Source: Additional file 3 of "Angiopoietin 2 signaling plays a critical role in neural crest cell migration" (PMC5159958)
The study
The authors film fluorescently labelled neural crest cells and endothelial cells together in living quail embryos during head development, and test what the secreted factor angiopoietin 2 does in neural crest migration.

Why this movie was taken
It is part of the basic description of the two cell populations in unperturbed embryos, here at rhombomere 6 (post-otic). Transgenic Tg(Tie1:H2B-EYFP) quail embryo in explant culture, starting at about HH stage 12. Green: endothelial cell nuclei. Magenta: neural crest labelled with the membrane dye DiI, injected before migration. Labels: R6, rhombomere 6; NT, neural tube (left); OV, otic vesicle (upper right). Confocal z-stacks, every 8 min according to the methods. Single panel; a boxed region of interest is shown first, and the last frame is a closer view (scale bar 20 µm, then 10 µm). One endothelial cell is marked by a spot, later with a track line; the asterisks are not explained in the caption. Printed clock: 0 to about 8 h 31 min.

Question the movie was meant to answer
How does an endothelial cell move in the r6 region, and how do its movements relate to the neural crest cells around it?

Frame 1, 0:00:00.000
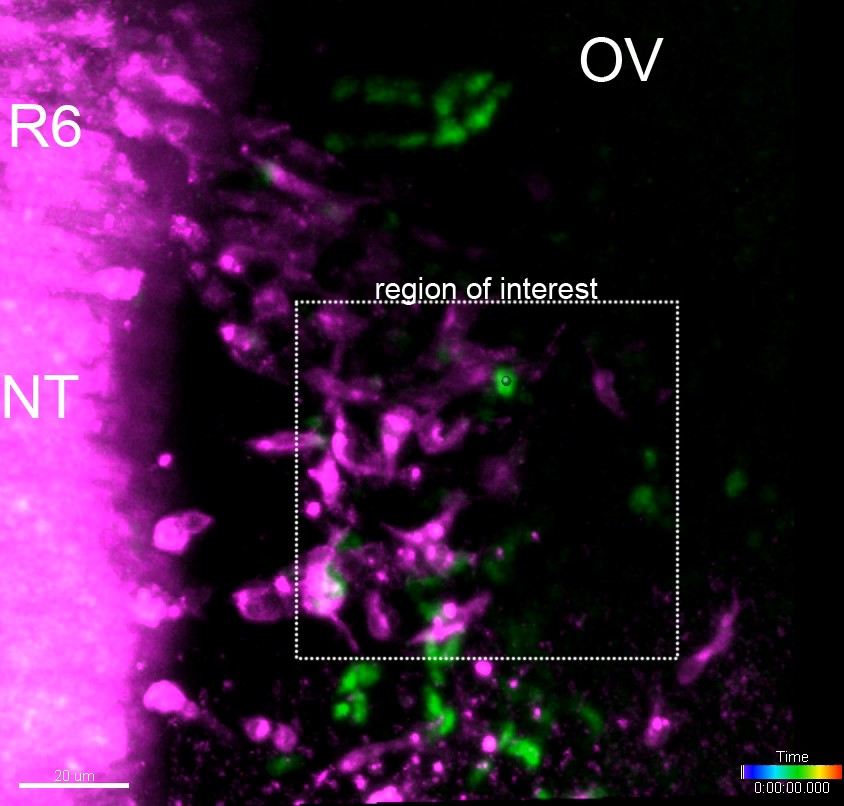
Neural crest cells at r6 have left the dorsal neural tube and are spreading into the mesenchyme behind the otic vesicle; from other work, this post-otic stream forks toward the third and fourth branchial arches (PMC2405773). DiI inserted in their membranes shows they are already well on their way: some rounded or short cells lie near the brightly loaded neural tube, while farther out many are elongated or branched, with processes reaching between neighbours, and a few are isolated lateral to the main group.

Endothelial cells share this space. In avian heads they arise from mesoderm as migratory angioblasts that join into cords and vessels. Here, Tie1-driven H2B-EYFP marks only their nuclei, some aligned in rows near the otic vesicle and clustered at the caudal end of the field, probably forming vessels, while others are scattered singly.

The marked endothelial cell is one of these singles, with a compact nucleus at the lateral edge of the crest group, close to crest processes. The film tests whether it travels with, ahead of or independently of these cells. Its own protrusions are unlabelled, DiI may miss some crest cells, and overlap in a projected stack need not mean contact, so its position alone cannot show signalling or guidance.

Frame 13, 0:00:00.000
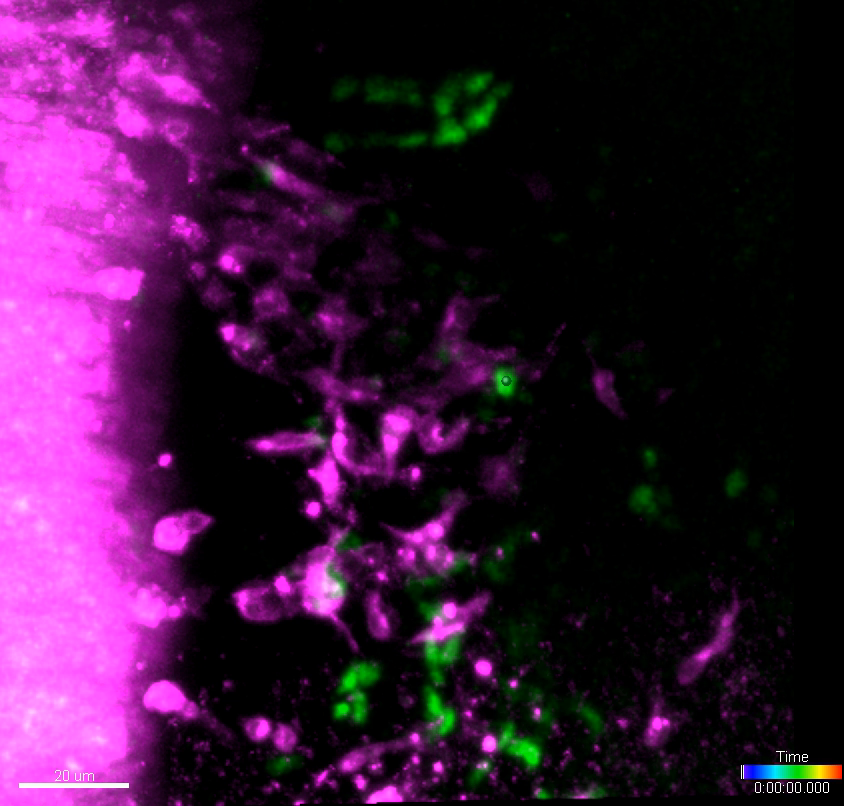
No biological time has passed: the clock still reads zero, and every crest cell and endothelial nucleus holds its place, so this interval says nothing yet about motility. It does fix the starting arrangement. The marked endothelial cell sits beside a broad, weakly DiI-labelled crest cell on its neural tube side, while a thin, beaded crest process and a separate spindle-shaped crest cell already lie lateral to it. The endothelial cell is therefore at the edge of the main crest group but not ahead of all the crest, and some crest cells have probably reached this level of mesenchyme without following this particular cell. Whether they passed it, or it moved in among them, cannot be known from a single time point. If it later keeps the same neighbours, shared movement becomes more likely; if it exchanges them, independent migration does.

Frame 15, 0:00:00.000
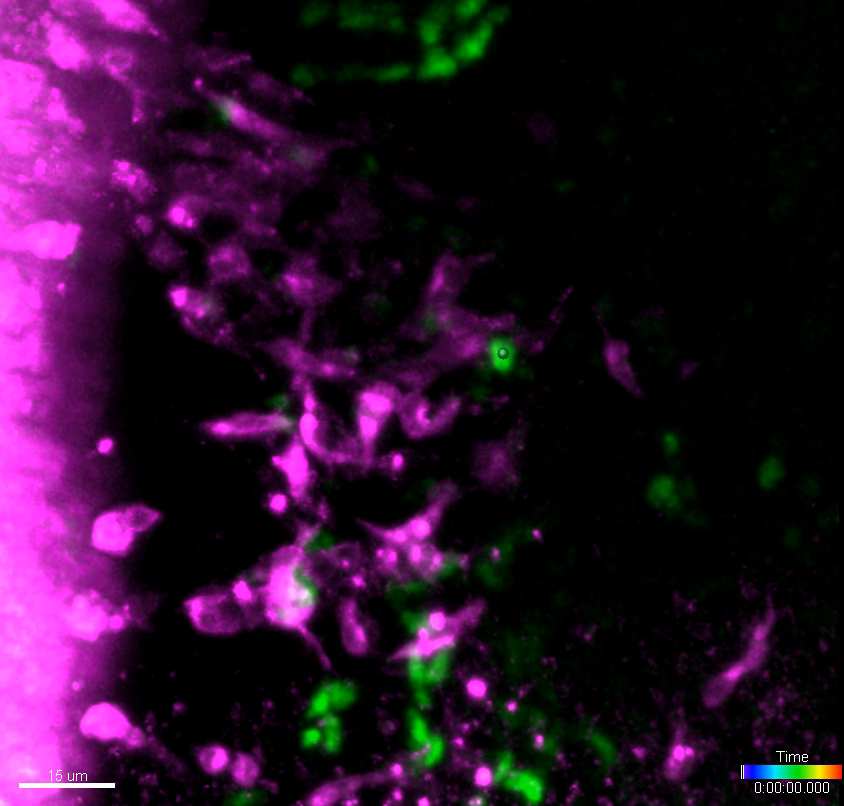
The cells are still at time zero: the view only closes in, and crest cells and endothelial nuclei keep their relative positions, so the apparent spreading is not migration.

The closer view does show how little space separates the two populations. The spindle-shaped crest cell lateral to the marked endothelial cell lies roughly 18 µm away in projection, less than about two crest-cell lengths. Unlabelled endothelial protrusions or crest filopodia could plausibly bridge that gap, though neither is shown doing so.

Calling the marked cell a single needs some qualification, because fainter Tie1 reporter signal lies close by, including among the crest cells on its neural tube side. This may come from deeper nuclei or from cells with weaker reporter expression. Other endothelial nuclei sit farther lateral and caudal, with no clear row of nuclei linking them to it. It could later join one of these groups or keep moving alone among the crest.

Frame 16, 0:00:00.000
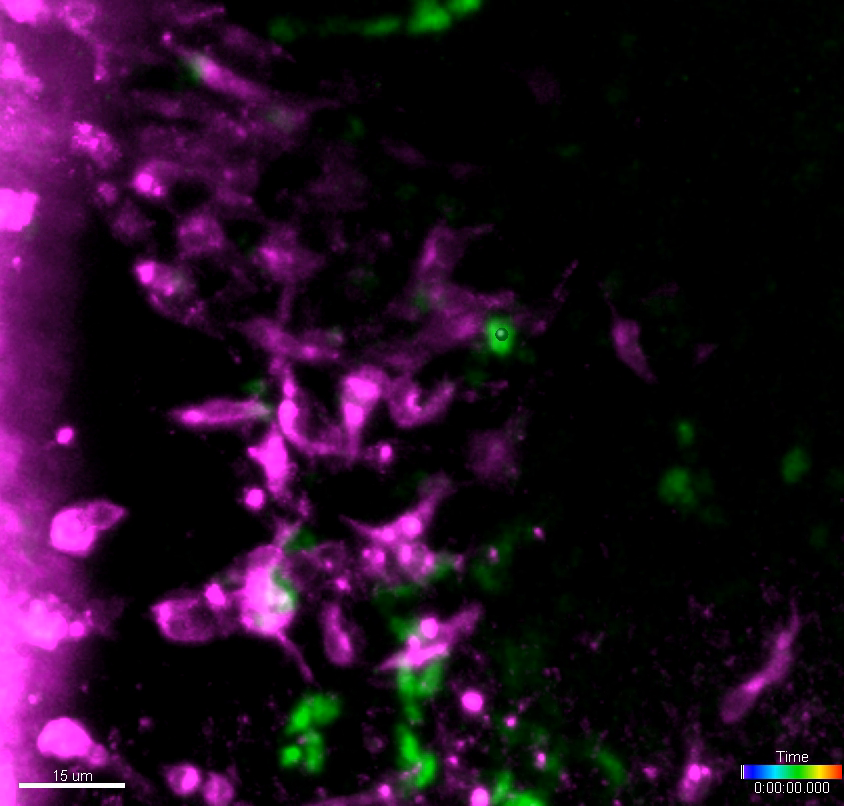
The crest cells and endothelial nuclei are still at time zero. The view is only closing in, so none of the cells' displacement is migration.

The arrangement does show that the marked cell is not the only site where the two populations meet. In the caudal part of the stream, a strongly DiI-loaded crest cell overlaps a Tie1-reporter nucleus in projection and sends a thin process, about 8 µm long, toward the nearby endothelial cluster, ending a few micrometres short of it. The overlap probably means that one cell lies above the other, since H2B-EYFP is nuclear and DiI marks membranes. The process could be a probing protrusion or a trailing tail; one time point cannot distinguish them.

Nearer the neural tube, a rounded crest cell has a paler lobe pointing laterally, either its own protrusion or a second, less labelled cell. Close spacing is therefore common here at the outset, so proximity alone would not make the marked cell a special guide.

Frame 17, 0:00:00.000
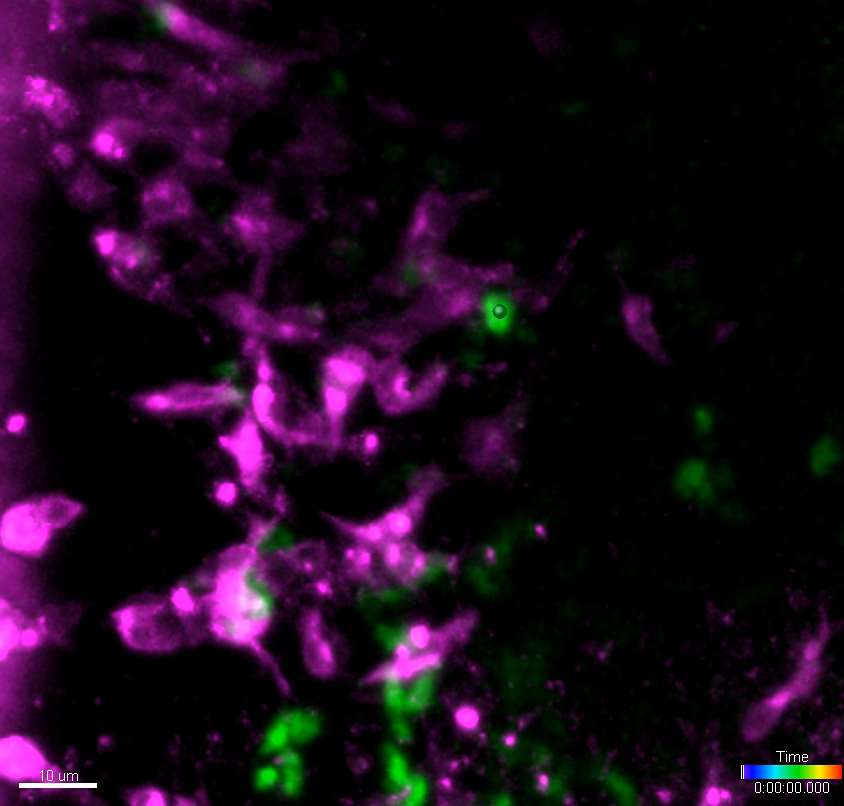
The crest cells and the marked endothelial cell are still at time zero. They keep the same neighbours and shapes while the view closes in, so this interval adds nothing about speed or direction.

The broad crest cell on the neural tube side reaches almost to the edge of the marked nucleus in projection. Because H2B-EYFP shows only chromatin, the endothelial cell's cytoplasm and membrane must extend beyond that edge, so the two cells may touch if they lie at the same depth. Movement will test this better than position: a lasting adhesion should make them shift together, whereas a passing encounter should let them slide apart.

Several compact, round DiI-bright bodies among the crest cells are only about 2 to 3 µm across, much smaller than the cell bodies. They are probably membrane fragments, dye aggregates or remnants of dying cells, and should not be counted as migrating crest.

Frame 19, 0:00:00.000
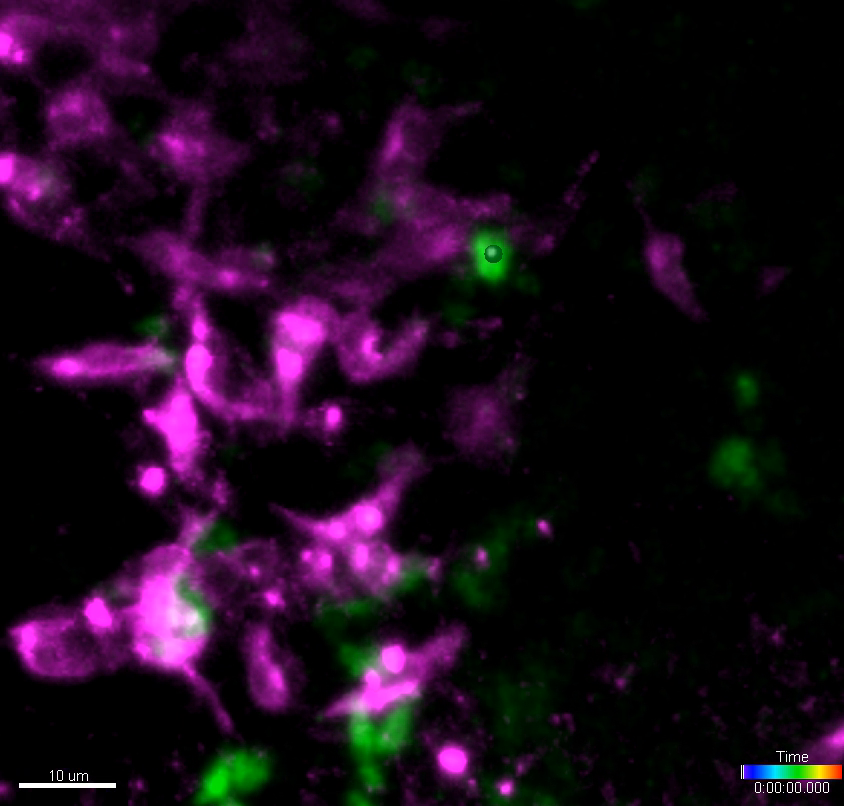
The crest cells and the marked endothelial cell are still at time zero. The view closes in while their shapes and neighbours stay the same, so there is still no evidence of migration.

The crest may already extend beyond the marked cell. Faint DiI signal from the broad crest cell continues along the rostral side of the endothelial nucleus, and the beaded process rises just lateral to it, running about 10 µm laterally and toward the otic vesicle. This is probably a crest filopodium or retraction fibre, its beads perhaps DiI-carrying membrane swellings or vesicles. If it belongs to the broad cell, that cell reaches past the endothelial cell, at the same depth or above or below it; it could also come from a separate, weakly labelled cell.

The lateral spindle-shaped crest cell lies mostly along the head-to-tail axis, and neither tapered end points at the marked nucleus. Its shape therefore gives no sign of attraction to that cell, though elongation alone cannot reveal which end leads.

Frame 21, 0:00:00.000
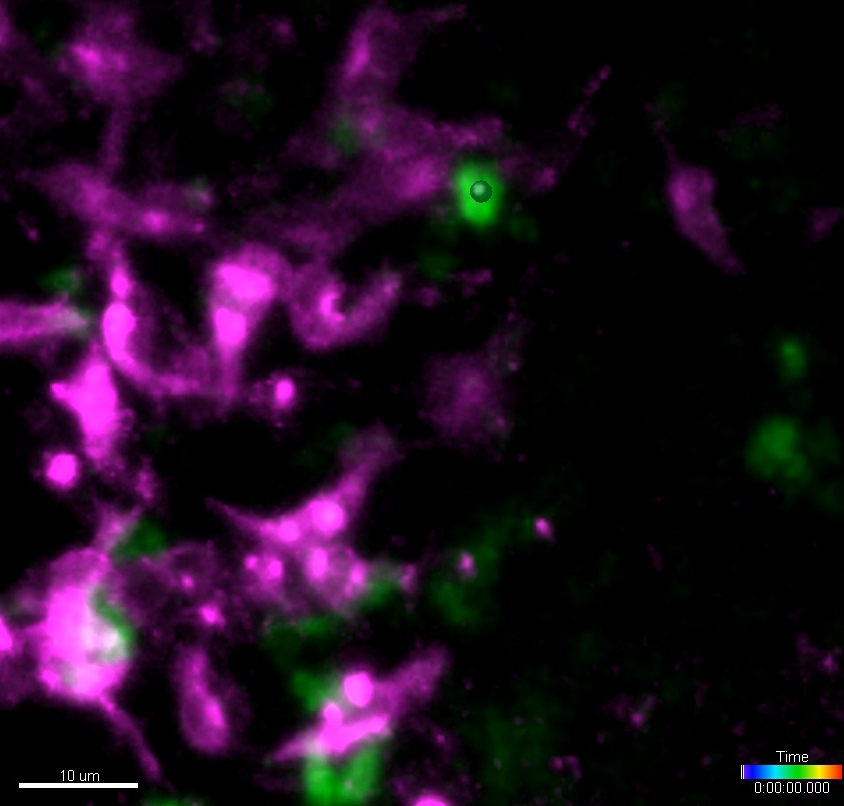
The crest cells and the marked endothelial cell have still not moved: the clock reads zero, and they enlarge together as the view closes in, keeping the same shapes and neighbours.

The closer view suggests how the crest cells' DiI is distributed. Several cells contain rounded, intensely labelled spots up to about 3 µm across. The two-armed cell in the caudal part of the stream has two of them in its body, while its tapering arms are labelled more evenly. These are probably endocytic compartments that have taken in labelled plasma membrane since the injection, though fragments lying over the cell would look similar. DiI brightness therefore reflects dye load and internalisation, not how active or migratory a cell is.

That cell's arms point in roughly opposite directions, one toward the neural tube and one laterally and rostrally. Only movement will show which is leading.

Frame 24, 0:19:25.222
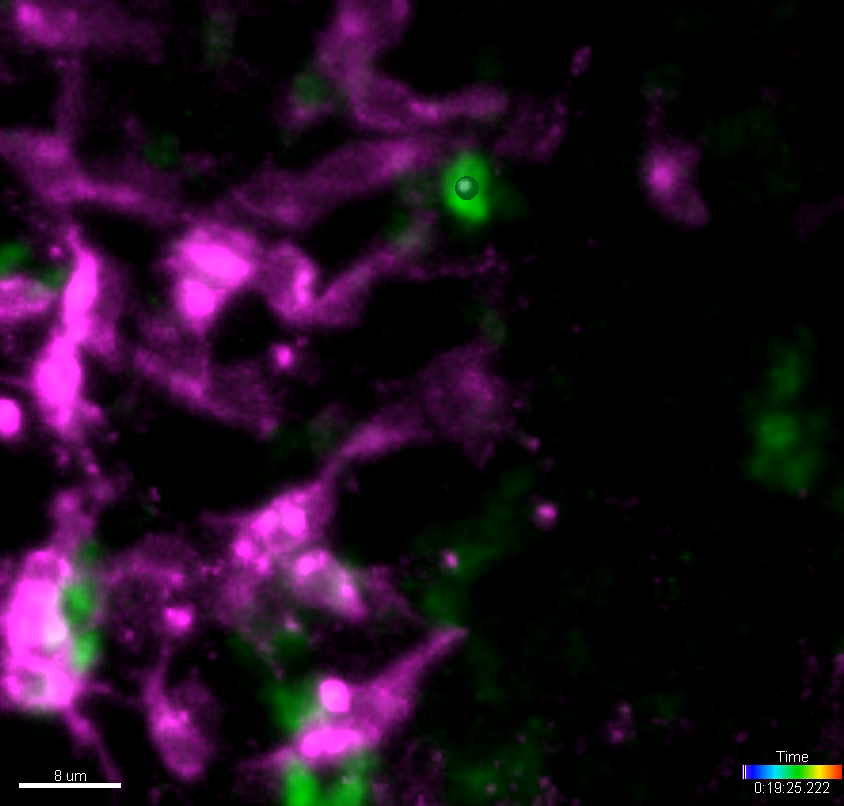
The crest cells have begun to remodel quickly, while the marked endothelial nucleus barely moves: in 19 minutes it shifts only about 1 to 3 µm caudally, depending on which neighbours it is compared with, close to what tissue drift could cause. The hooked crest cell on its neural tube side straightens and extends an arm from roughly 7 µm to about 2 µm from the nucleus, so here a crest protrusion approaches a nearly stationary endothelial cell. This could be guided or simply exploratory.

In the caudal stream, the two-armed cell's lateral arm becomes continuous in projection with a faint crest cell, mostly after 8 minutes, while its neural tube-side arm fades and shortens. The lateral arm is therefore probably leading, driven by actin assembly, and may have made crest–crest contact. The lateral spindle cell instead shortens as its caudal end withdraws.

The "broad crest cell" of earlier notes now resolves into at least two: one pointing at the marked nucleus, another passing rostral to it.

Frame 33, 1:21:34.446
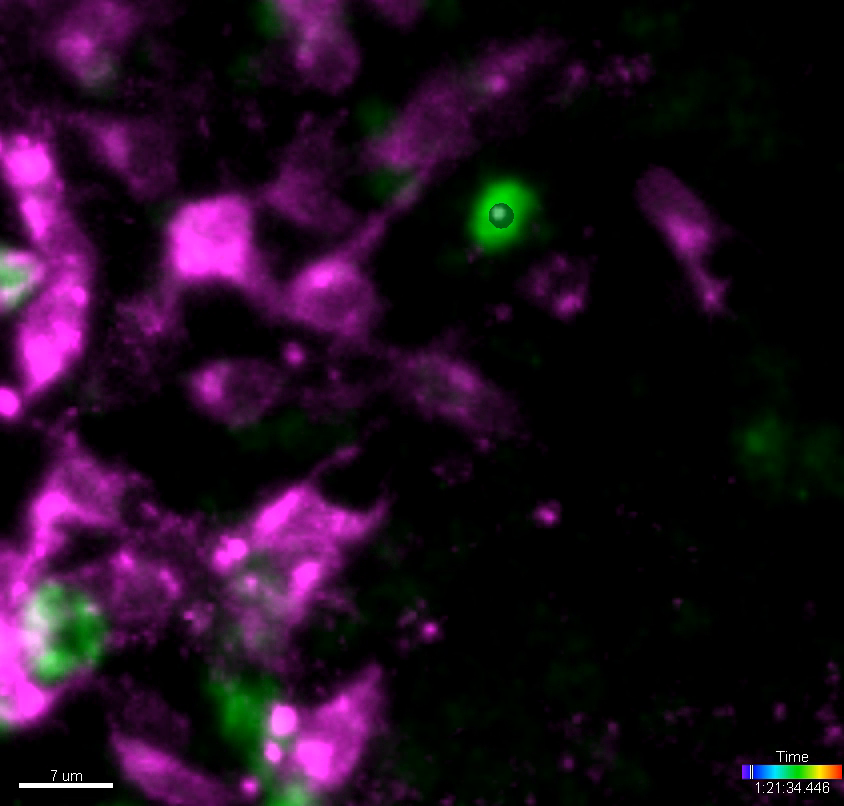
The marked endothelial cell moves in a short step and then pauses. By about 36 minutes its nucleus is stretched obliquely, and by 53 minutes it has shifted roughly 4 µm laterally and caudally and rounded up, with little net progress since. The stretching probably reflects cytoskeletal forces moving the nucleus through tight mesenchyme.

The hooked crest cell does not close on it: its body moves into the arm, which thins but still ends 3 to 4 µm short, now meeting a more rostral crest cell in projection. That rostral cell extends laterally past the endothelial nucleus, while the lateral spindle cell regrows a caudal process and moves about 5 µm caudally. The endothelial cell therefore neither leads nor holds its neighbours together.

The two-armed cell's lateral arm separates from the faint crest cell by 25 minutes, then withdraws as new lateral points form, so my "leading" label held only briefly. Contact inhibition, known in other neural crest, could explain this, as could ordinary protrusion turnover.

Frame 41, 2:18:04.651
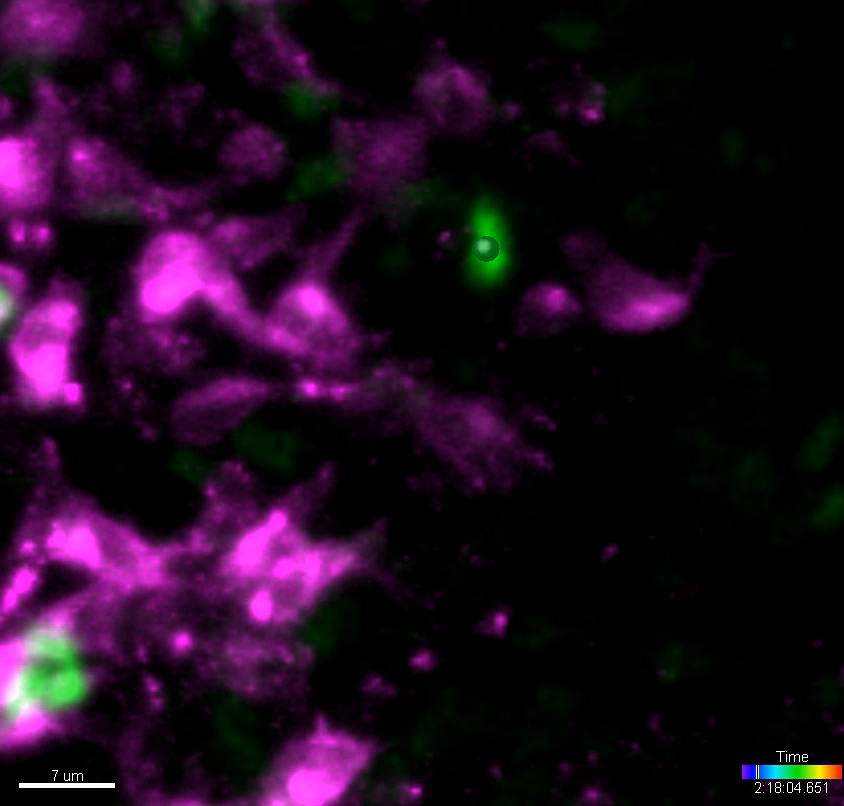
The marked endothelial cell reshapes without really migrating. Its nucleus broadens mediolaterally by 1:38, then narrows and aligns head-to-tail by 2:07. It ends about 2 to 3 µm caudally, but nearby crest cells and the endothelial cluster shift by similar amounts, so tissue drift could explain this. Its unlabelled cell body is probably pulling in changing directions, though nuclear rotation in a crowded space would look similar.

The crest cells rearrange more. The hooked cell's arm retracts, widening its gap to the nucleus to about 8 µm, which argues against sustained attraction. The lateral spindle cell withdraws its caudal process, rounds, then re-extends mediolaterally, with a thin process pointing outward at 2:18. Between it and the endothelial nucleus lies a separate, weakly labelled rounded body, about 5 µm across, probably a small crest cell; it stays within about 1 to 3 µm of the nucleus throughout, so the endothelial cell does have one persistent close neighbour while it is nearly stationary.

Closer to the neural tube, a rounded crest cell elongates and joins a more lateral one through a thin beaded strand from about 1:55, resembling the crest chains known elsewhere. The rostral cell resolves into two bodies, either separating neighbours or daughters.

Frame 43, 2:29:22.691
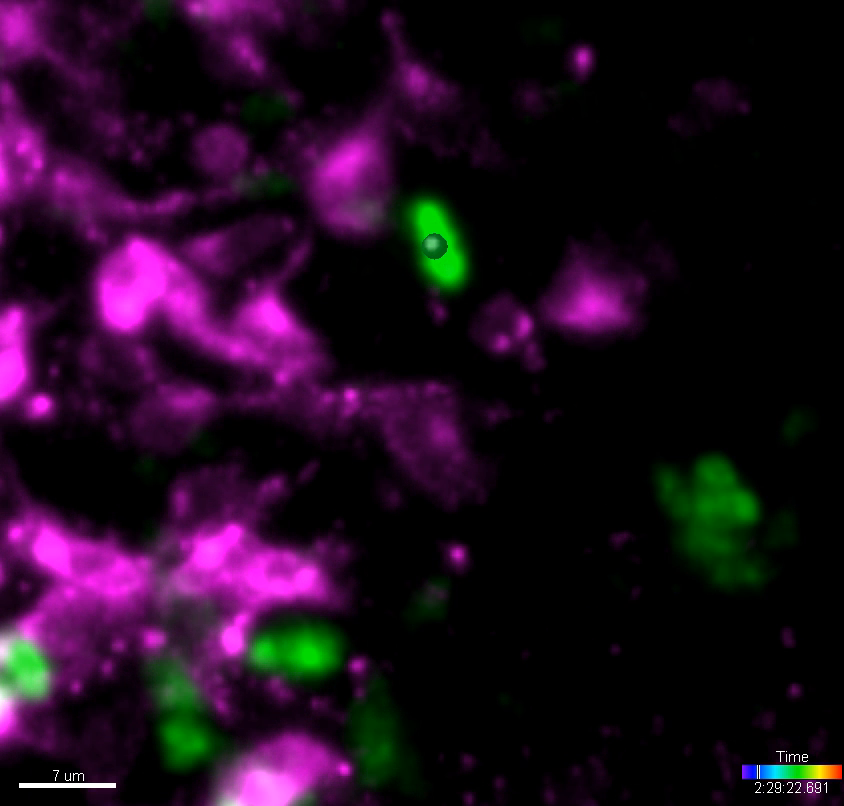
The marked endothelial cell still reorients more than it migrates. Its nucleus tilts from nearly head-to-tail into a rostromedial-to-caudolateral axis and shifts roughly 3.5 µm toward the neural tube. About 2.5 µm of that is shared by crest cells throughout the view in a single step after 2:23, so tissue or explant drift explains most of it; about 1 µm remains as its own movement.

Several Tie1-reporter nuclei appear abruptly beneath the caudal crest and farther lateral during the last 6 minutes. Simultaneous arrival or promoter activation is unlikely; the stack has probably begun sampling a different depth. That also makes the brightening of the rostral crest cell, and its narrowed gap of about 1 µm to the marked nucleus, weak evidence for approach.

Crest connections largely persist, including the beaded strand, while protrusions turn over: the lateral crest cell loses most of its hooked lateral process. The small rounded crest body between it and the marked nucleus keeps its place close to both.

